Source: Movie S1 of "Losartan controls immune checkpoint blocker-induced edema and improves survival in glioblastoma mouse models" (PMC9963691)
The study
The authors implant glioblastoma cells in the brains of mice and test how the blood pressure drug losartan, alone or with an anti-PD1 antibody, affects the tumour, its vessels, brain swelling and immune cells.

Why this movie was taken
It is the control for a companion movie of a losartan-treated mouse. A living, anaesthetised mouse with a GL261 tumour, given PBS only, is imaged repeatedly through a circular transparent cranial window 8 mm in diameter. The tumour was implanted in the upper left quadrant of the image. The method is Doppler optical coherence tomography, which detects perfused vessels; no fluorescent marker is described. In these greyscale frames vessels appear dark on a light background. Single panel, 9 frames, images from different days coregistered. Printed labels run from Day 5 to Day 14; the caption calls Day 1 the start of treatment, at 1 mm tumour diameter, so the exact zero of the printed clock is unsure. No scale bar visible.

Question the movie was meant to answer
What do the perfused vessels in and around a control-treated tumour look like over days, and do they change?

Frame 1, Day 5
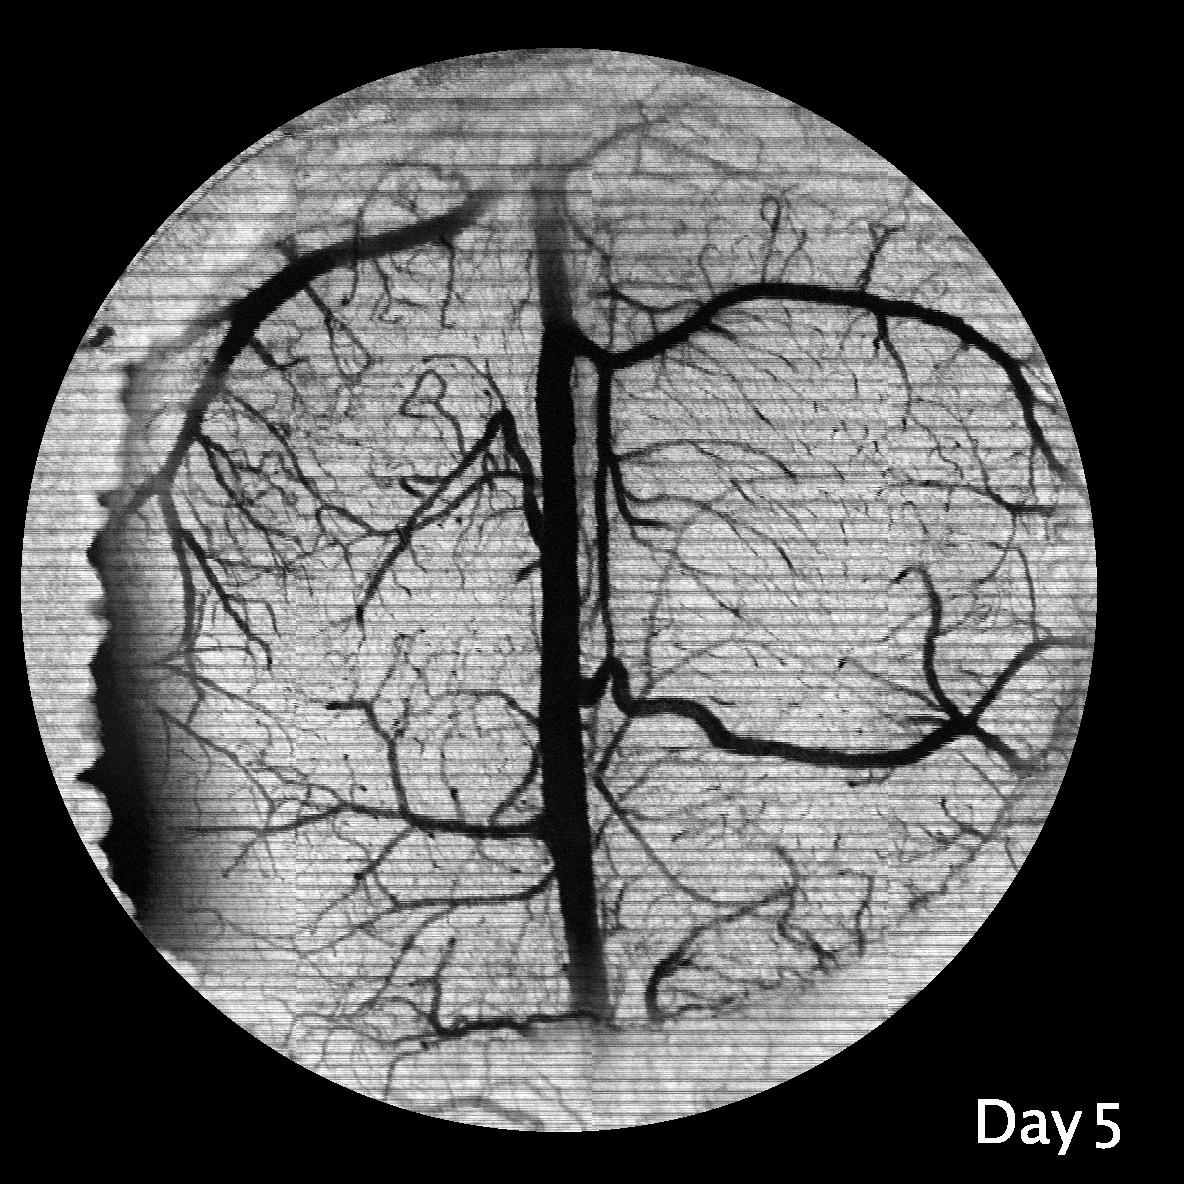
The system is the surface circulation of a living mouse cortex sharing one hemisphere with a growing GL261 glioma. Pial arteries feed the cortex through penetrating branches and capillaries, and surface veins return the blood to the superior sagittal sinus, the thick straight trunk on the midline. Doppler contrast comes from moving blood, so a vessel that is compressed or stalled would fade even if its wall survived. Gliomas in other work secrete VEGF, which makes vessels sprout, dilate, twist and leak, while tumour growth and oedema squeeze vessels inside the closed skull. This PBS-treated mouse shows that course without losartan, which blocks the angiotensin II type 1 receptor.

At Day 5 both hemispheres are well perfused. The opposite hemisphere, a useful internal reference, drains through smooth, tapering veins joined by fine, roughly parallel branches. In the implanted quadrant, a large curving vein and a bridging vein to the sinus still carry flow, and between them lie finer, more tortuous branches, including a closed loop. These may be early tumour-driven remodelling, but without a pre-implantation image, normal variation is possible. No tumour margin is visible, and the sinus runs straight, so the hemisphere shows no obvious midline displacement yet.

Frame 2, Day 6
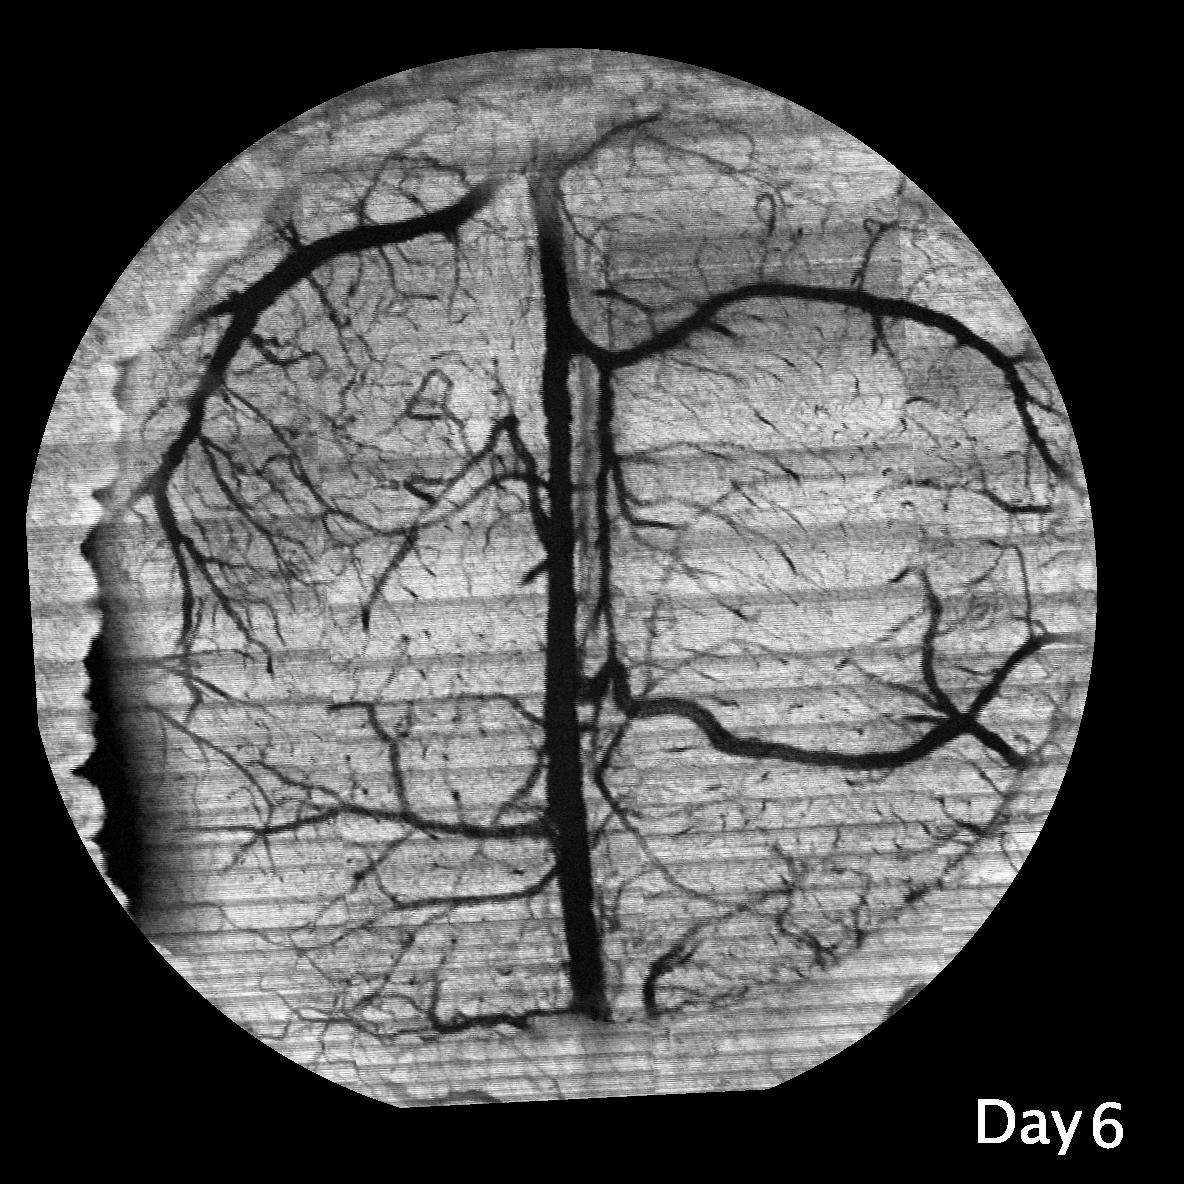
The tumour-bearing hemisphere keeps its vascular layout over this day, with no clear wave of sprouting or vessel loss. The large curving vein, the bridging vein and the small closed loop all still carry flow in the same arrangement, so that loop is a persistent vessel rather than a passing flow pattern. They sit slightly further apart, however: the large vein's medial part lies about 0.07 mm further forward, and the loop about 0.04 mm nearer the midline, while the large opposite veins move 0.03 mm or less. Early swelling of the quadrant could do this, but one day's shift is close to registration error.

The sinus flow signal narrows from about 0.28 to 0.20 mm, and some fine branches weaken on both sides, including the reference hemisphere. A change shared by both sides points to whole-animal flow, perhaps anaesthetic depth or blood pressure, or to the broad motion bands on this day, rather than to local compression by the tumour. The diagonal tributary of the bridging vein also looks patchier, but it is no thinner, and vessels elsewhere lose contrast too, so squeezing there is not supported. Tumour cells are probably dividing meanwhile, without yet visibly rerouting surface drainage.

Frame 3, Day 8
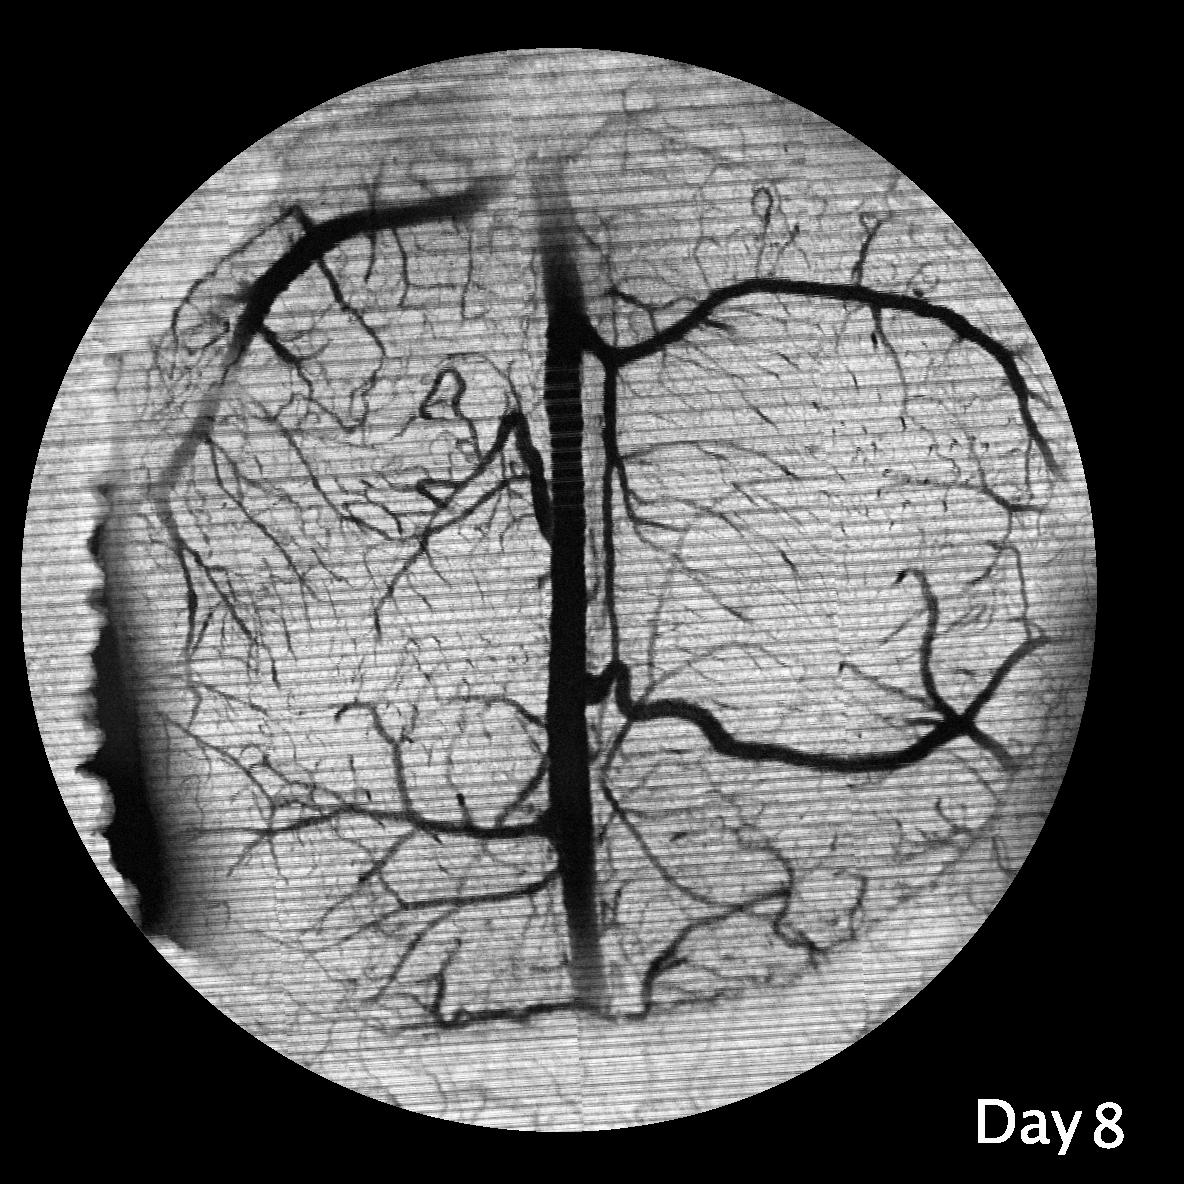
The tissue of the tumour-bearing quadrant is spreading apart. Since Day 5 the large vein's medial trunk has moved about 0.2 mm forward, the small loop about 0.13 mm toward the midline, and the sinus beside the quadrant about 0.06 mm toward the opposite hemisphere, while the rear sinus stays put and most opposite vessels move 0.05 mm or less. Vessels diverging around the implant site are what an early mass effect would produce, from tumour, oedema or both. The sinus still looks nearly straight.

The lateral stretch of the large curving vein has faded, and its flow signal has narrowed from about 0.16 to 0.12 mm, while its tributaries still show flow. Squeezing fits that narrowing, although the front end of the sinus fades too, so imaging depth may contribute.

The small loop has become thicker and continuous, perhaps through VEGF-driven dilation or diverted blood. The bridging vein only regains its Day 5 width as the sinus signal also recovers, which better whole-animal flow would explain. Its diagonal tributary refills near the junction, but its distal half stays thinner than on Day 5. A winding branch and fine tangle are now clear outside the large vein, either newly perfused or better detected.

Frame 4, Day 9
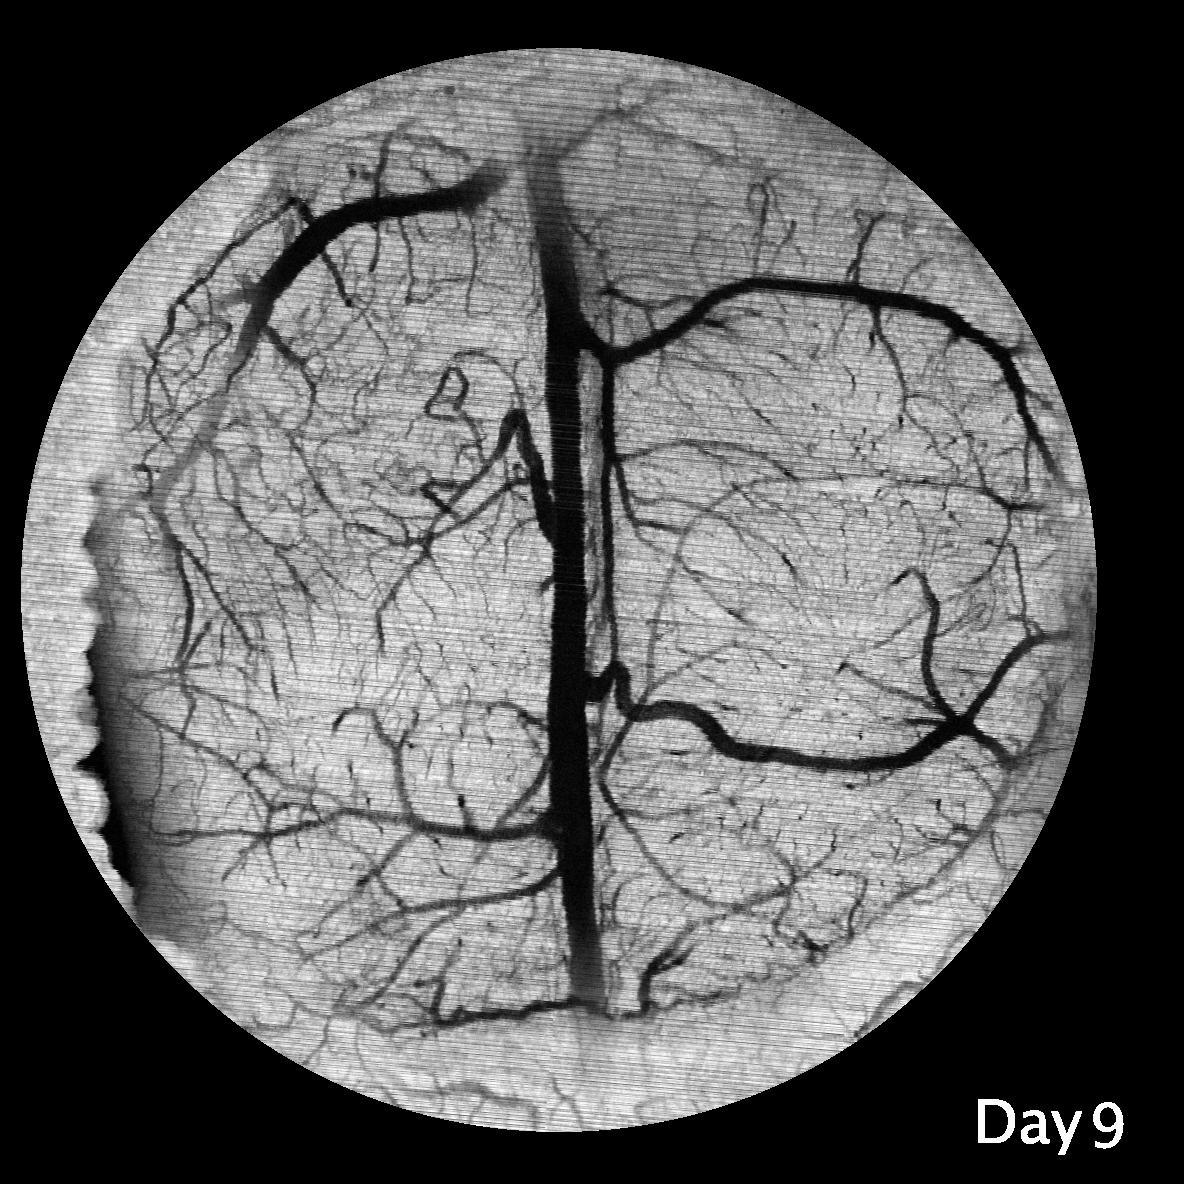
Tortuous vessels are filling in along the flank of the tumour-bearing quadrant. The winding branch outside the large curving vein now carries a stronger, more continuous flow signal and joins a denser mesh, and crooked branches have become clearer above that vein. Fine vessels also sharpen in the reference hemisphere, where a smooth arcing vessel already present on Day 5 becomes easier to follow, so weaker motion banding explains part of the gain. The local excess of winding vessels still fits VEGF-driven sprouting or recruitment of existing collaterals, which flow imaging cannot separate.

Perfusion is also weakening locally. The fading of the large vein has advanced about 0.2 mm toward the sinus, though its lateral stretch remains faint but continuous. A branch descending from this vein toward the centre of the quadrant keeps a strong proximal part, while its distal segment becomes thin and faint, perhaps through compression or diverted flow. The small loop has thinned again while the bridging vein stays broad, so my Day 8 suggestion of sustained dilation does not hold for the loop.

The large vein's trunk moves forward by a further 0.06 mm, but the sinus holds its position, so the pressure shows first in the quadrant itself.

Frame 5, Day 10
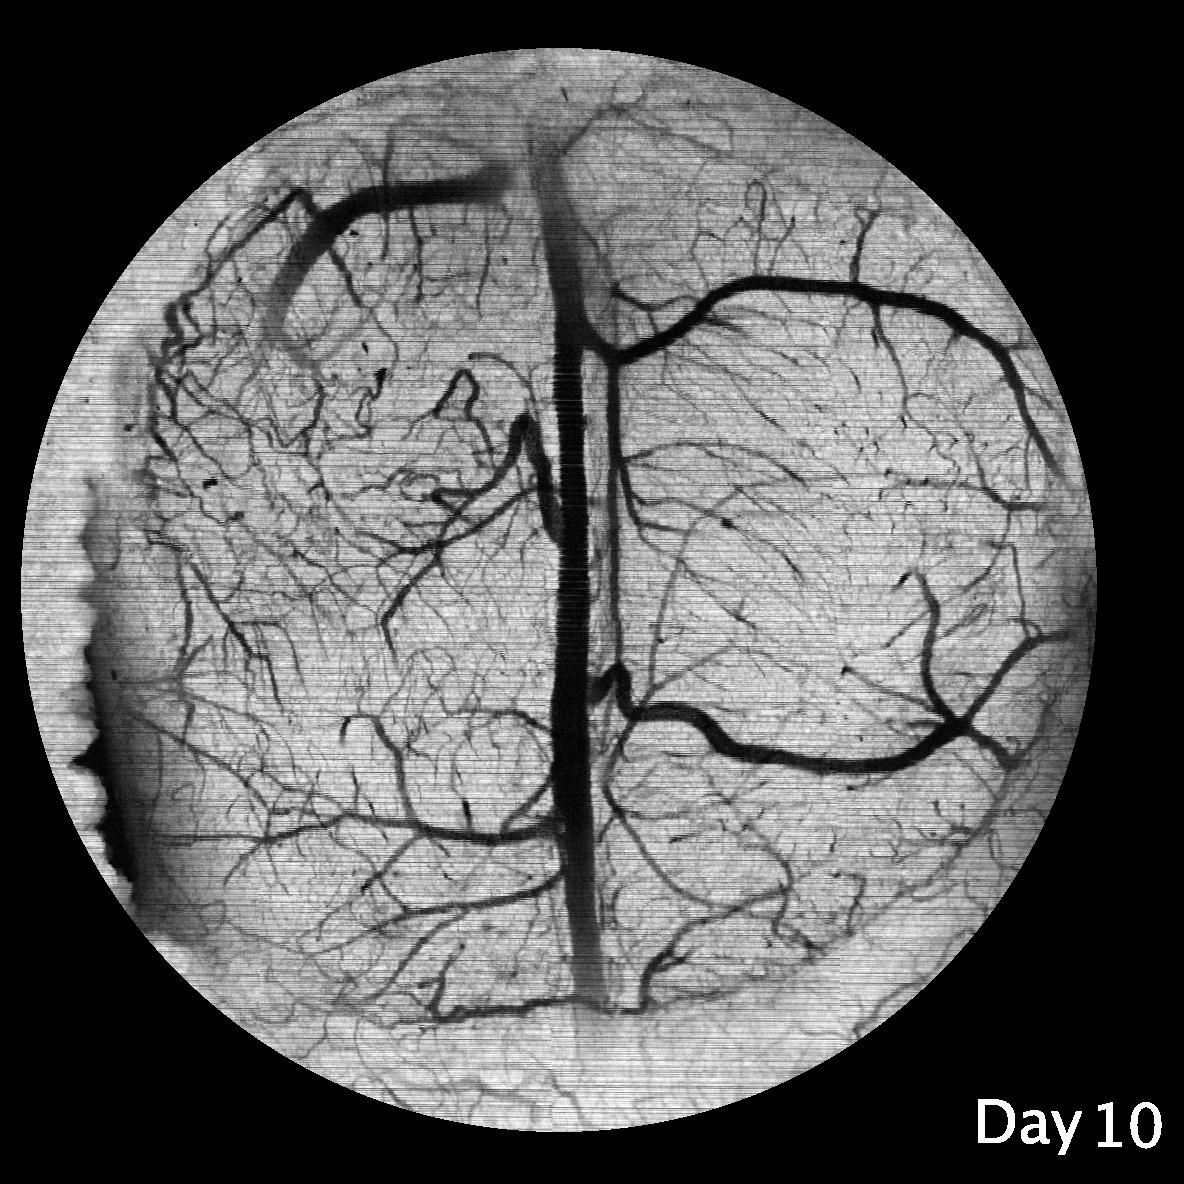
The tumour-bearing hemisphere is probably rerouting its drainage. The large curving vein loses detectable flow along its lateral stretch and fades out at its bend, about 0.3 mm nearer the sinus than the day before, while its medial trunk still fills. At the bend the vein keeps its full width of about 0.2 mm but loses roughly a third of its contrast. That argues against simple flattening there; sinking below the imaged depth, tumour growing over it or slowed flow fit as well as pressure does, so the vessel may survive.

Around the lost segment, small crooked vessels form a denser mesh, and the flank branch has thickened and coiled. The bridging vein begins to widen on its tributary side, its diagonal tributary refills, and the small loop strengthens, which fits collaterals taking diverted blood as well as VEGF-driven sprouting and dilation. Opposite large veins keep their calibre, so the main change is local, although some fine vessels sharpen on both sides.

Mass effect is now measurable. Since Day 5 the sinus beside the quadrant has moved about 0.1 mm toward the opposite hemisphere, the loop about 0.2 mm toward the midline and the large vein's trunk about 0.3 mm forward, while the rear sinus and the most lateral opposite veins barely move.

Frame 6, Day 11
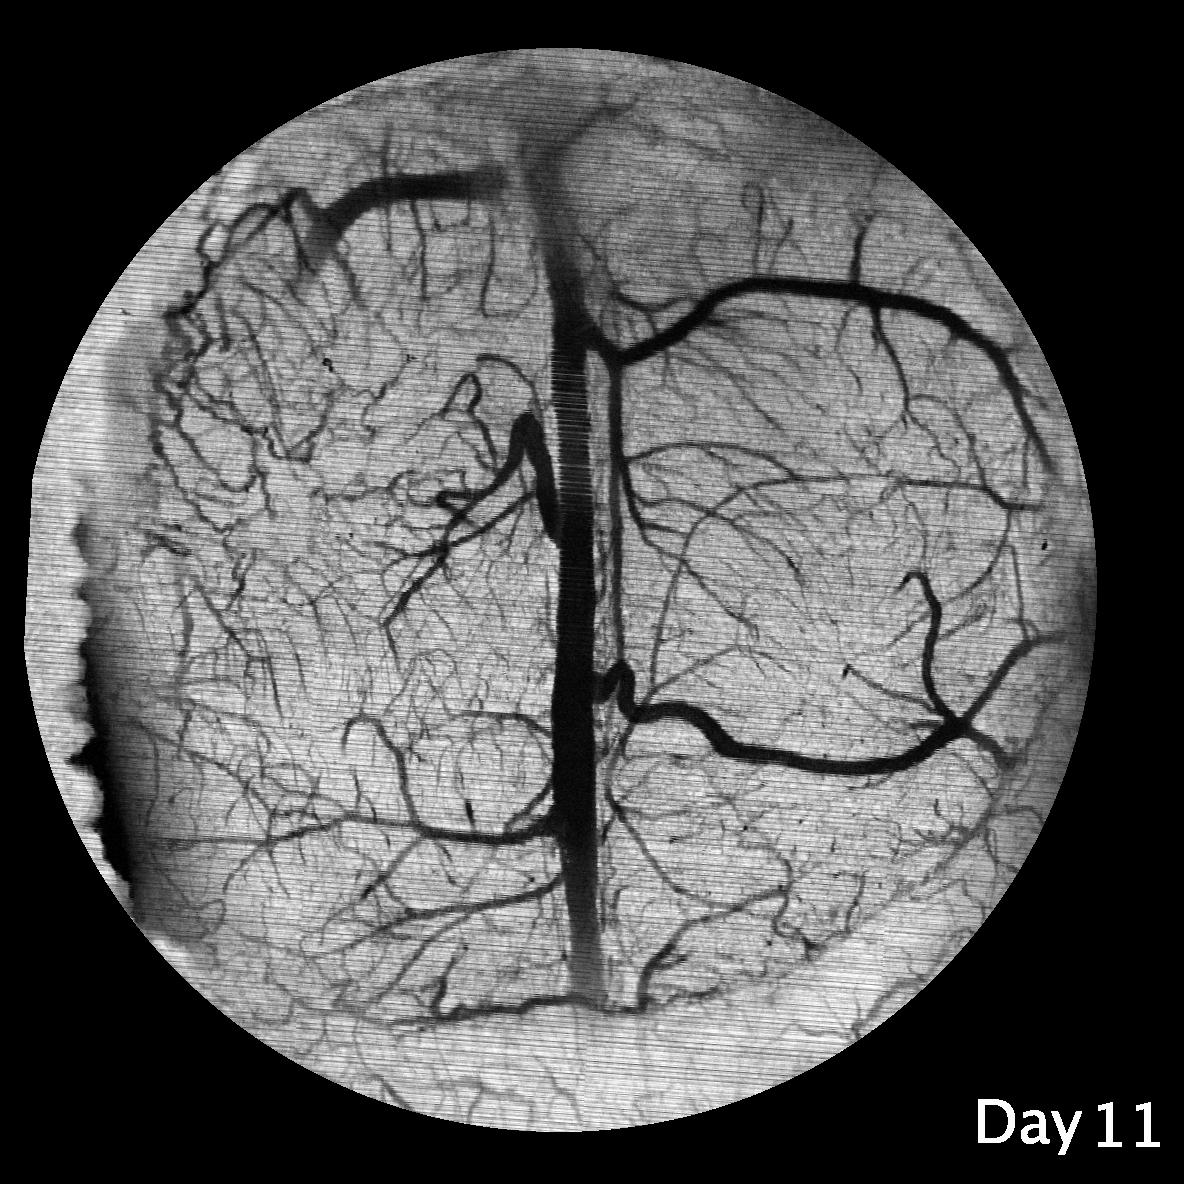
The tumour-bearing hemisphere loses more of its surface drainage. Detectable flow in the large curving vein now stops just past its junction with the flank branch, so the faint bend seen on Day 10 is gone and the loss has advanced about 0.5 mm toward the sinus in a day. The fading end stays broad and blurred rather than tapering, so displacement below the imaged depth, tumour cover or stalled flow remain at least as likely as squeezing.

Where that vein ran, a crowded mesh of long, crooked vessels carries flow. The flank branch has become more looped and still connects with the vein's surviving trunk, probably giving blood a collateral way out. VEGF-driven remodelling would fit the tortuosity. The tributary side of the bridging vein widens again, to about 0.14 mm from 0.10 mm on Day 5, as expected if it takes on diverted blood.

Perfusion is not rising everywhere: the small loop weakens, and branches between it and the mesh fade. Opposite large veins keep their calibre; their hemisphere's arcing vessel stands out more strongly, probably through better detection. The sinus, loop and large-vein trunk creep on by only 0.02 to 0.04 mm, so mass effect continues more slowly than the day before.

